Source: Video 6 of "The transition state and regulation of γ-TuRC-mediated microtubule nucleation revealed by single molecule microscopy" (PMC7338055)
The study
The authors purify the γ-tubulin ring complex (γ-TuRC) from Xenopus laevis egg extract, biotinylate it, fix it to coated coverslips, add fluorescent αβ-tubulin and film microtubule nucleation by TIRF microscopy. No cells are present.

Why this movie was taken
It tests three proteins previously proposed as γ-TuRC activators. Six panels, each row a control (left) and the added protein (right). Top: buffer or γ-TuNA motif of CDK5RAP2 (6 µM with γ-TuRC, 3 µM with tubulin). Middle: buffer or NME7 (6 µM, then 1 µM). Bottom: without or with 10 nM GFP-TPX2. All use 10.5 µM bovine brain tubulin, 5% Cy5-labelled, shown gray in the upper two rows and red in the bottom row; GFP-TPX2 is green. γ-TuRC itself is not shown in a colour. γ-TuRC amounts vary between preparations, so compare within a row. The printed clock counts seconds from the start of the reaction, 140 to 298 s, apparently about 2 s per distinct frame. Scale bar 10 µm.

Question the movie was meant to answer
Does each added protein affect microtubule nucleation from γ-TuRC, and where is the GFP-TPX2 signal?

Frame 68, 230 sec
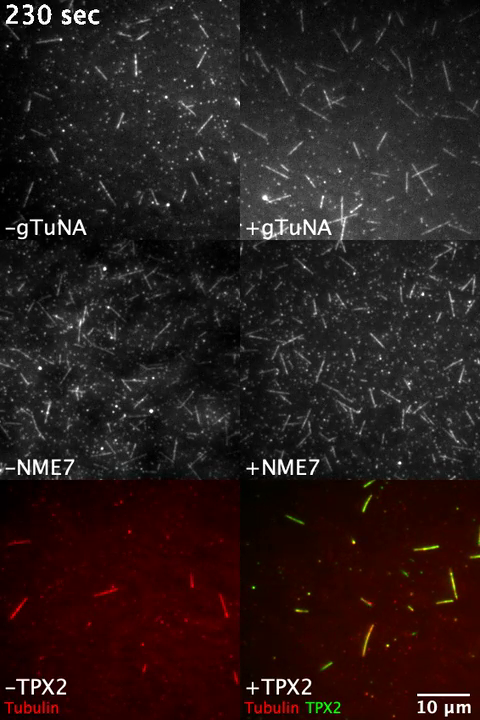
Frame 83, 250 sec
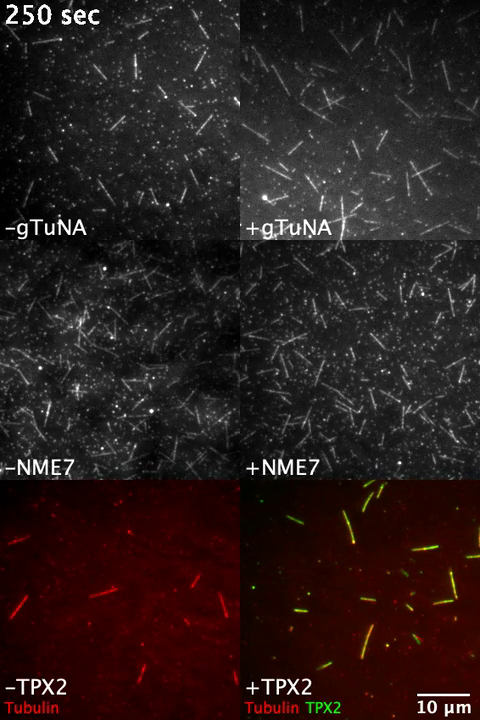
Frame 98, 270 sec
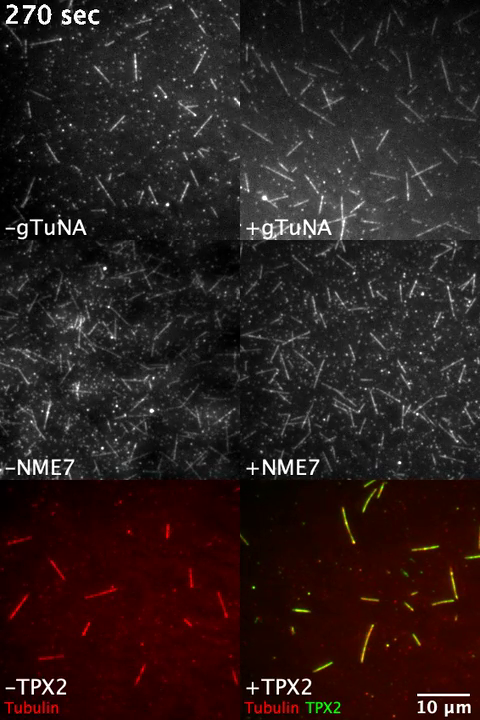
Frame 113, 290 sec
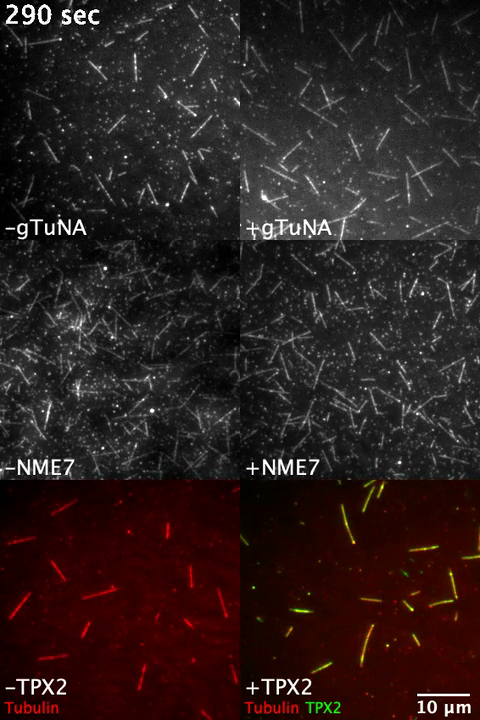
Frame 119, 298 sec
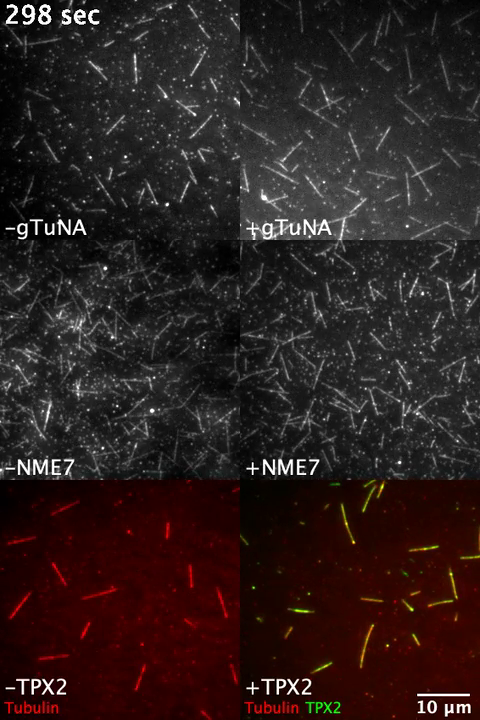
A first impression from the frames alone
A site that lost its microtubule keeps a TPX2 spot and grows a filament again along the same axis. Seen: the coated microtubule shortens from one end from 250 s, is only a TPX2-rich spot with little tubulin by 266 s, and a coated rod near 1 µm lies on the same axis by 290 s. Inference: either the anchored complex templated a second microtubule, or a remnant below the optical limit was rescued, possibly because TPX2 protected it. Reuse of one γ-TuRC would be a notable property of the template. Keeping the old axis on a pivoting tether favours a surviving remnant over a new start.

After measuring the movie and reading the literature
Some lost microtubules regrow from the same spot
A TPX2-coated microtubule shrank to a dot and then a filament grew again from the same end along nearly the same line; across the movies checked, 3 of 8 lost microtubules that could be followed did this, only one of them with TPX2, and why they regrow is untested.

What cannot be tested comes first. γ-TuRC is unlabelled, tubulin is sparsely labelled, and the +TPX2 panel holds one complete loss. The movie therefore cannot say what regrows, or whether TPX2 matters.

The observation itself is real. A TPX2-coated microtubule about 4 µm long shortens from its free end over roughly 14 s while the remainder stays bright. By 266 s only a spot is left. Its TPX2 is far above background; its tubulin is not, although a second way of summing gives the colour of ordinary lattice. From about 278 s a filament lengthens from the same point, reaching about 1 µm, at roughly the earlier speed and on the old axis.

Tipping out of the illuminated layer is the obvious artefact. The same filament does tip earlier, three times, and leaves a similar spot. Those episodes are abrupt and full length comes straight back, whereas the late event is progressive in both directions.

Of 11 losses examined in this movie and video 9, three came too late to score. Three of the remaining eight regrew from the same end: one of one with TPX2, one of one with γ-TuNA, one of six with no added protein. Regrowth can thus happen without TPX2, but most lost filaments did not return in about 40-100 s, and a TPX2 effect can be neither claimed nor dismissed. The search was not exhaustive, so this is not a rate.

Several measurements cut against a clean second start. The γ-TuNA site keeps a patch at its minus end during the gap. The buffer site shows no lattice signal for about 30 s, but its filament was dim before and three times brighter afterwards, so its height changed and a raised stub could be missed. At the TPX2 site a stub up to about 0.4-0.5 µm is allowed (inferred). I give a surviving stub about 45% and re-nucleation about 40%. The kept axis does not help, because this anchor was stiff throughout. Nor is the TPX2 spot clearly special: some positions traced backwards had no TPX2 before their rod, others had some.

The source paper mentions few catastrophes and lasting minus-end caps; I found no mention of reuse, though one kymograph appears to show a rescue. A later paper reports re-nucleation from the same γ-TuC after depolymerisation. What is left as new is small: one such regrowth with a TPX2 spot in the gap. Labelled γ-TuRC, dense tubulin label and many sites with and without TPX2 would decide.

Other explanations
1. Hidden lattice stub rescued: about 45%. For: red limit of about 0.4-0.5 µm at the TPX2 site, patch at the γ-TuNA site, short lags. Against: gap of about 30 s in buffer with no signal, weakened by the height change. 
2. Re-nucleation on the same γ-TuRC: about 40%. For: the paper says γ-TuRC persists on minus ends; known elsewhere. Against: 1 of 6 in buffer; γ-TuRC not seen. 
3. Tipping out of the TIRF layer: about 5%. The same filament tips at 158, 170-174 and 182-184 s and leaves a similar spot (TPX2 sum 713-1131), but abruptly and with full length back in one to a few frames. The late event is progressive both ways. Regrown red/green is 0.8 against 0.36 for the old rod, which fits new lattice, but several other rods also drift redder, so this is weak. 
4. Neighbouring complex within about 1 px: about 5% (inference; not calculated). 
5. Other, including compression: about 5%. 
TPX2 protecting a stub or priming a complex is a modifier of 1 or 2, about 10%, and is untested. Whether the residual spot is special is also unclear: of 8 rod positions traced back, 3 (x408,y607; x415,y639; x326,y506) had only background TPX2 before the rod, but x297,y610 had 19-63 and x412,y593 up to 75 at the sampled times, x366,y600 had early transient signal, one rose gradually and one was bright throughout; positions were not verified minus ends. TPX2 spots with no tubulin also occur elsewhere in the panel.

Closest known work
Nearest: PMC10940162 (2024, opened in part): purified γ-TuC on coverslips re-nucleates after its microtubule depolymerises; scored, with kymographs and a video, and strongly increased by CDK5RAP2 and chTOG. Different: labelled γ-TuC, 17.5 µM tubulin, and no TPX2 test found by keyword; I did not see its tubulin-alone value in Fig. 2f. Left as new: one regrowth with a TPX2 spot held in the gap, on Xenopus γ-TuRC, mechanism unknown. 
PMC7280788 (2020, opened in part): TPX2 raises human γTuRC nucleation, suggested to suppress depolymerisation of the nascent microtubule; no regrowth after loss found in the passages read. 
PMC3260198 (abstract only): rescues at lattice islands. PMC6959270 (abstract only): TPX2-tubulin co-condensates on microtubules.

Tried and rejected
1. First crop missed the target (panel starts at y=480); redone. 
2. Raw loss detection flagged mostly pivots, tipping and clock digits; a net-loss filter was used instead. It found the known +TPX2 event as its only hit in that panel and none in -TPX2. Limits: NME7 panels and video 3 were not put through it; five smaller +gTuNA hits and the lower-ranked hits of videos 1, 2 and 9 were not montaged, so 3 of 8 is not a rate. 
3. Counted as not regrown: -gTuNA x77,y73 (about 100 s), x233,y132 (crowded, less certain), x14,y123 (a later rod lies beside it on another axis; could also be a lost or tipped filament); video 9 x207,y430 (about 40 s) and x180,y553 (rod about 80 s later at another angle). 
4. Three +gTuNA losses came too late to score. 
5. Automatic lengths failed in the two gray panels, giving zeros and flicker; segment intensity used instead, where the tip readout also failed. 
6. Axis retention as evidence for a stub: rejected, because the anchor was stiff beforehand. 
7. My earlier statement that TPX2 is a bystander: withdrawn; the counts cannot show it.

